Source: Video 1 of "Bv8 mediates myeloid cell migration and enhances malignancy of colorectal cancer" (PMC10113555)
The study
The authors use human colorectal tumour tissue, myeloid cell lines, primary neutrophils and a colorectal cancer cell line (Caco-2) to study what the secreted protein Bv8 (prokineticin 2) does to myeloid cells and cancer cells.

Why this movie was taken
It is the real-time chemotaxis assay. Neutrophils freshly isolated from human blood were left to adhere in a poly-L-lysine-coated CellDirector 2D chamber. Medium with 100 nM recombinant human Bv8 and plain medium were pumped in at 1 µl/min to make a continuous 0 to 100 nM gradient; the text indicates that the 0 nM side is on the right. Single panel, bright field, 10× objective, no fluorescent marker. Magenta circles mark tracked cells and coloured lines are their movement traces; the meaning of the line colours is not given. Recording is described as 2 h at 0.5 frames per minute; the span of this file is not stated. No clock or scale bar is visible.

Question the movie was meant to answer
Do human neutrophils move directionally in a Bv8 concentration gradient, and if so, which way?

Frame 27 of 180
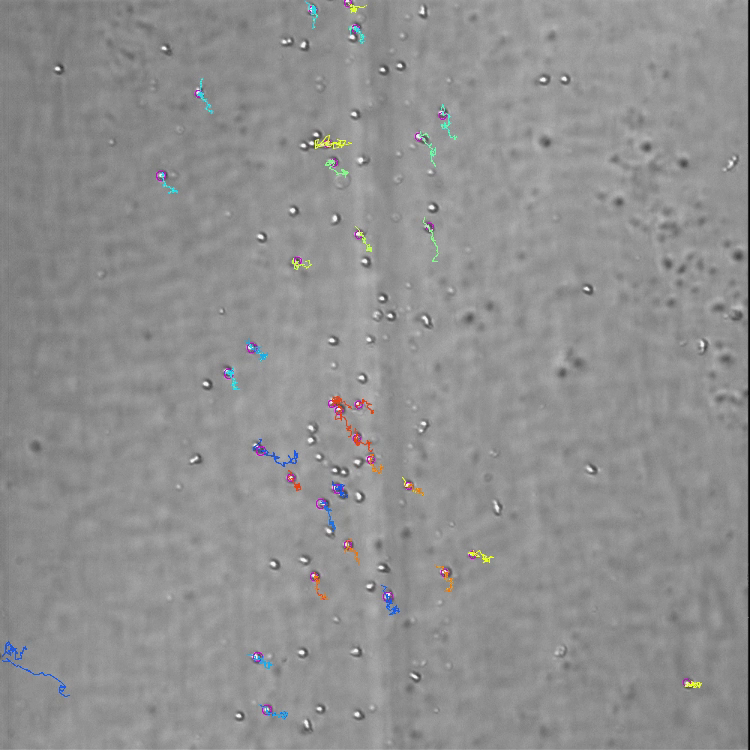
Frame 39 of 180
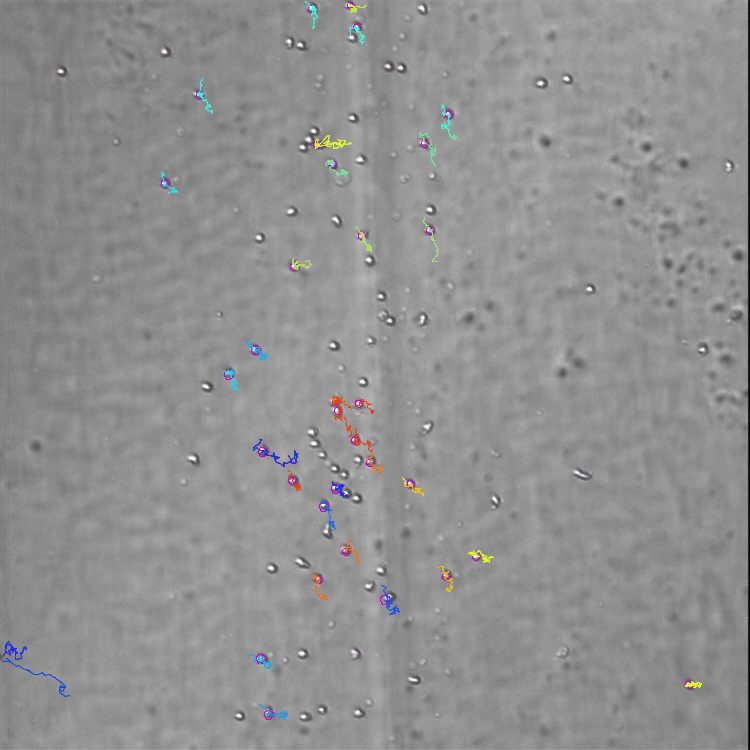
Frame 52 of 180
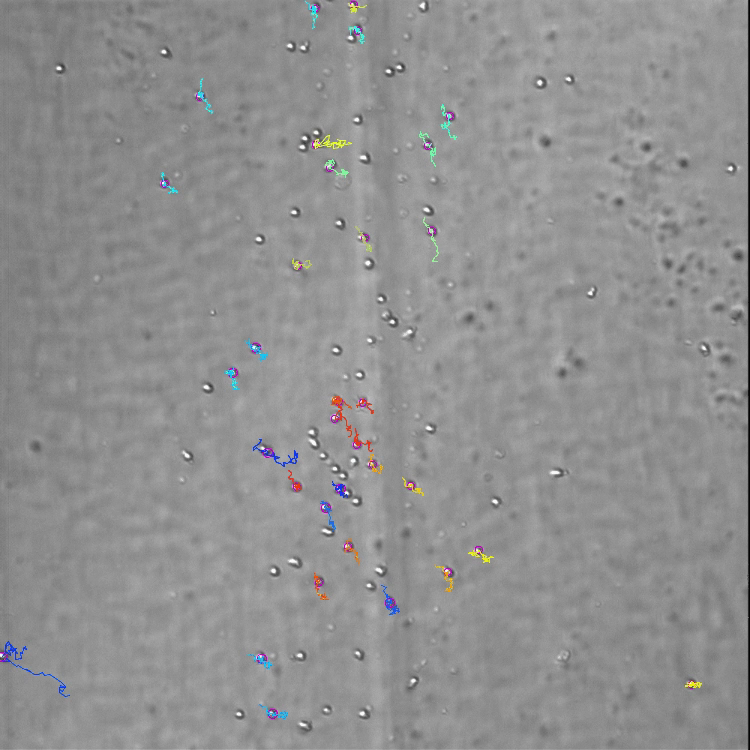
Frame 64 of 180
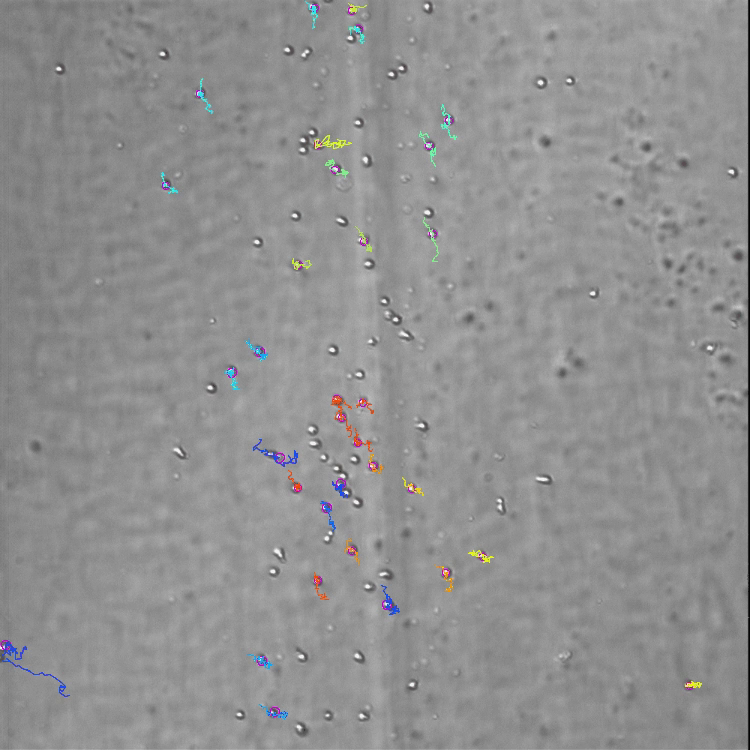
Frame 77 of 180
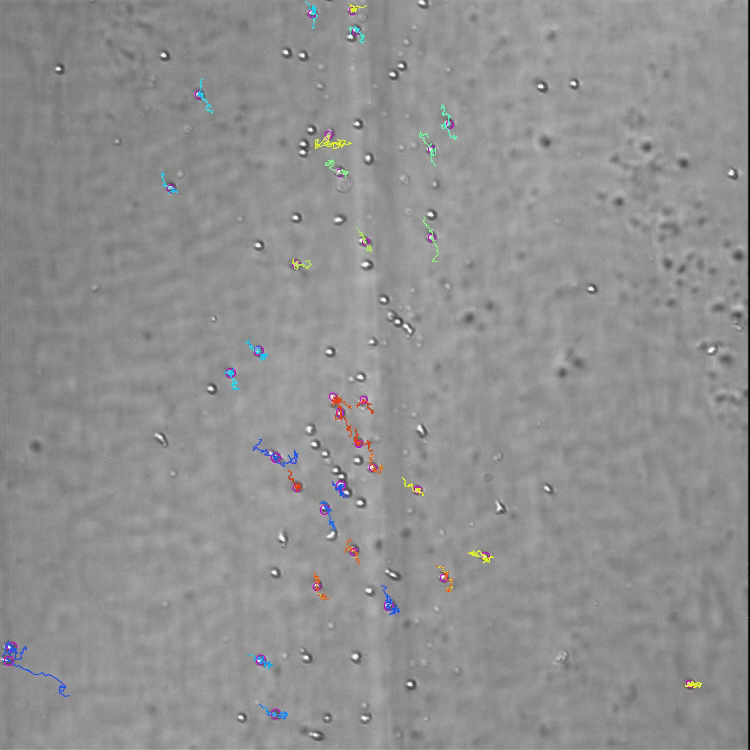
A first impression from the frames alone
One neutrophil runs over four diameters toward Bv8, collapses its front, then retraces the path to near its start. Seen: the cell elongates along the gradient, runs toward Bv8 (about frames 39-64), rounds by 77, bends and re-aims around 106, then crawls back until about 144, ending close to its starting position along the gradient. Known: neutrophils can desensitise to a ligand, and polarity can be rebuilt in a new direction. Inference: a random reversal is the simplest reading, but a sign change in the response after adaptation to higher Bv8, or following material it deposited on its outward run, would also give out-and-back travel.

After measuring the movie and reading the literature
One wandering neutrophil loops out and back
One of the four white blood cells seen to move clearly toward the Bv8 side turned round and came back near its start by a different path, which looks most like ordinary wandering, although with one cell and no Bv8-free control the cause is untested.

What cannot be tested comes first. The movie has no Bv8-free or uniform-Bv8 partner, no gradient tracer and no trail dye, and the only figure of this experiment, Supplemental Figure 2, could not be opened as an image. What follows is the motion of one cell; its cause is untested.

Seen: the uncircled cell on the stated Bv8-poor side hardly moves at first, stretches along the gradient, runs 49 pixels toward the Bv8 side, slows and rounds, slides downward, bends, and crawls back at about half the speed until it is 5 pixels from its starting x. The field is still and the track continuous. The 180 frames contain only 42 distinct images, so each phase rests on few time points.

Two parts of the description fail. The run is about 3.4 cell diameters, unless cell width is used. And the cell does not retrace its path: it draws an open loop, with the return 17-26 pixels from the outward path at equal x, or 8-19 after removing the drift shared by other cells. Trail-following is disfavoured but not excluded, because the cell body could touch an old track where the gap is small.

How often does this happen here? Of four tracks going at least 20 pixels toward Bv8, one came back; of eleven tracks moving at least 25 pixels after drift correction, again one. The tracked set includes fragments, so these are counts of tracks.

Is it chance? The evidence is mixed. Against chance, speed-matched random walks return this completely in 0.8-4% of cells, and a two-run null gives 0.9-8%. For chance, the cell was picked because it returned, and in groups of four to eleven movers the two-run figures imply one such case 4-61% of the time. The heading turns gradually, as in a U-turn. Against a common Bv8 threshold, another cell deeper in the Bv8 side kept going toward Bv8, but a cell-specific adaptation remains open.

The paper's readable text reports 76% of 216 cells moving toward lower Bv8 and no single-cell reversals. The nearest opened paper shows human neutrophils moving back and forth in opposing gradients; another describes U-turns by polarised neutrophils. What is left as new is one uncontrolled loop in a Bv8 gradient. Ordinary wandering is my best guess, inferred and not shown; many long tracks with and without Bv8 would settle it.

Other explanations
1. Sign change after adaptation to Bv8, about 8%. For: out along the stated gradient, back nearly opposite; low per-cell chance. Against: no shared concentration threshold, since u22 kept going toward Bv8, x 189 to 125, from a more Bv8-rich position, and 3 of 4 left-going tracks did not return. A cell-specific clock is untested.
2. Another local cue, about 5%: untested.
3. Flow or drag, about 3%. For: cells share about +6 px right, +14 px down against a still background. Against: 6 px cannot give a 45 px return.
4. Unstable gradient, about 3%: not measured; I did not test synchrony of turns across cells.
5. Trail-following, about 2%. Against: centre-to-centre distance is mostly 7-20 px. Not fully excluded: with a cell about 12-18 px across, cell edges could still touch an old track where the gap is small, and a trail would be invisible here.
6. Tracking error, identity swap, splice, about 1%.

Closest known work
Nearest: PMC3897492 (opened, passages). Human neutrophils go back and forth in opposing IL-8/LTB4 gradients over up to 80 min, and resemble a persistent random walk in isotropic conditions. Same: out-and-back single-cell tracks. Differs: two opposing attractants, repeated oscillation, isotropic and single-gradient comparisons. Left as new: only one anecdotal loop in a stated Bv8 gradient.
PMC8595366 (opened, passages): polarised neutrophils often steer the original front through a U-turn instead of repolarising. Same: mode of turning. Differs: optogenetic HL60 cells in channels.
PMC6856356 (opened, passages): Cxcr1 desensitises, Cxcr2 supports bidirectional motion. Differs: zebrafish wounds, other receptors.
PMC5789854 (opened, passages): C5a and IL-8 give exploratory, low-directionality migration. Differs: mazes, no return paths seen in the passages.
PMC10646312 (opened, passages): amoeboid random walks, including neutrophils. PMC5507070 (opened): chemotaxis weakens as a gradient stabilises. PMC9776816 (opened): prokineticin receptors, no reversal data in the passages.
One search for Bv8 and neutrophil migration listed no single-cell reversal study.

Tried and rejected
Stage drift and splices: rejected; repeated images only. Common cell drift: real, too small along x. Path overlap: 'retraces' rejected; trail-following disfavoured. Shared threshold: contradicted by u22. Random-walk and two-run nulls: the return is uncommon per cell, which went against my reading. Return counts in all tracks, including recovered circled ones: 1 of 4 left-going, 1 of 11 movers. My first count of 8 movers was from an incomplete tracker and is replaced. The bottom-left circled cell enters during the movie and travels away from the Bv8 side without returning.
Corrected from the first version: I no longer draw a conclusion about the 76% claim. Circled tracks had median net +13 px right and uncircled +2 px in an incomplete set, which is only a lead.

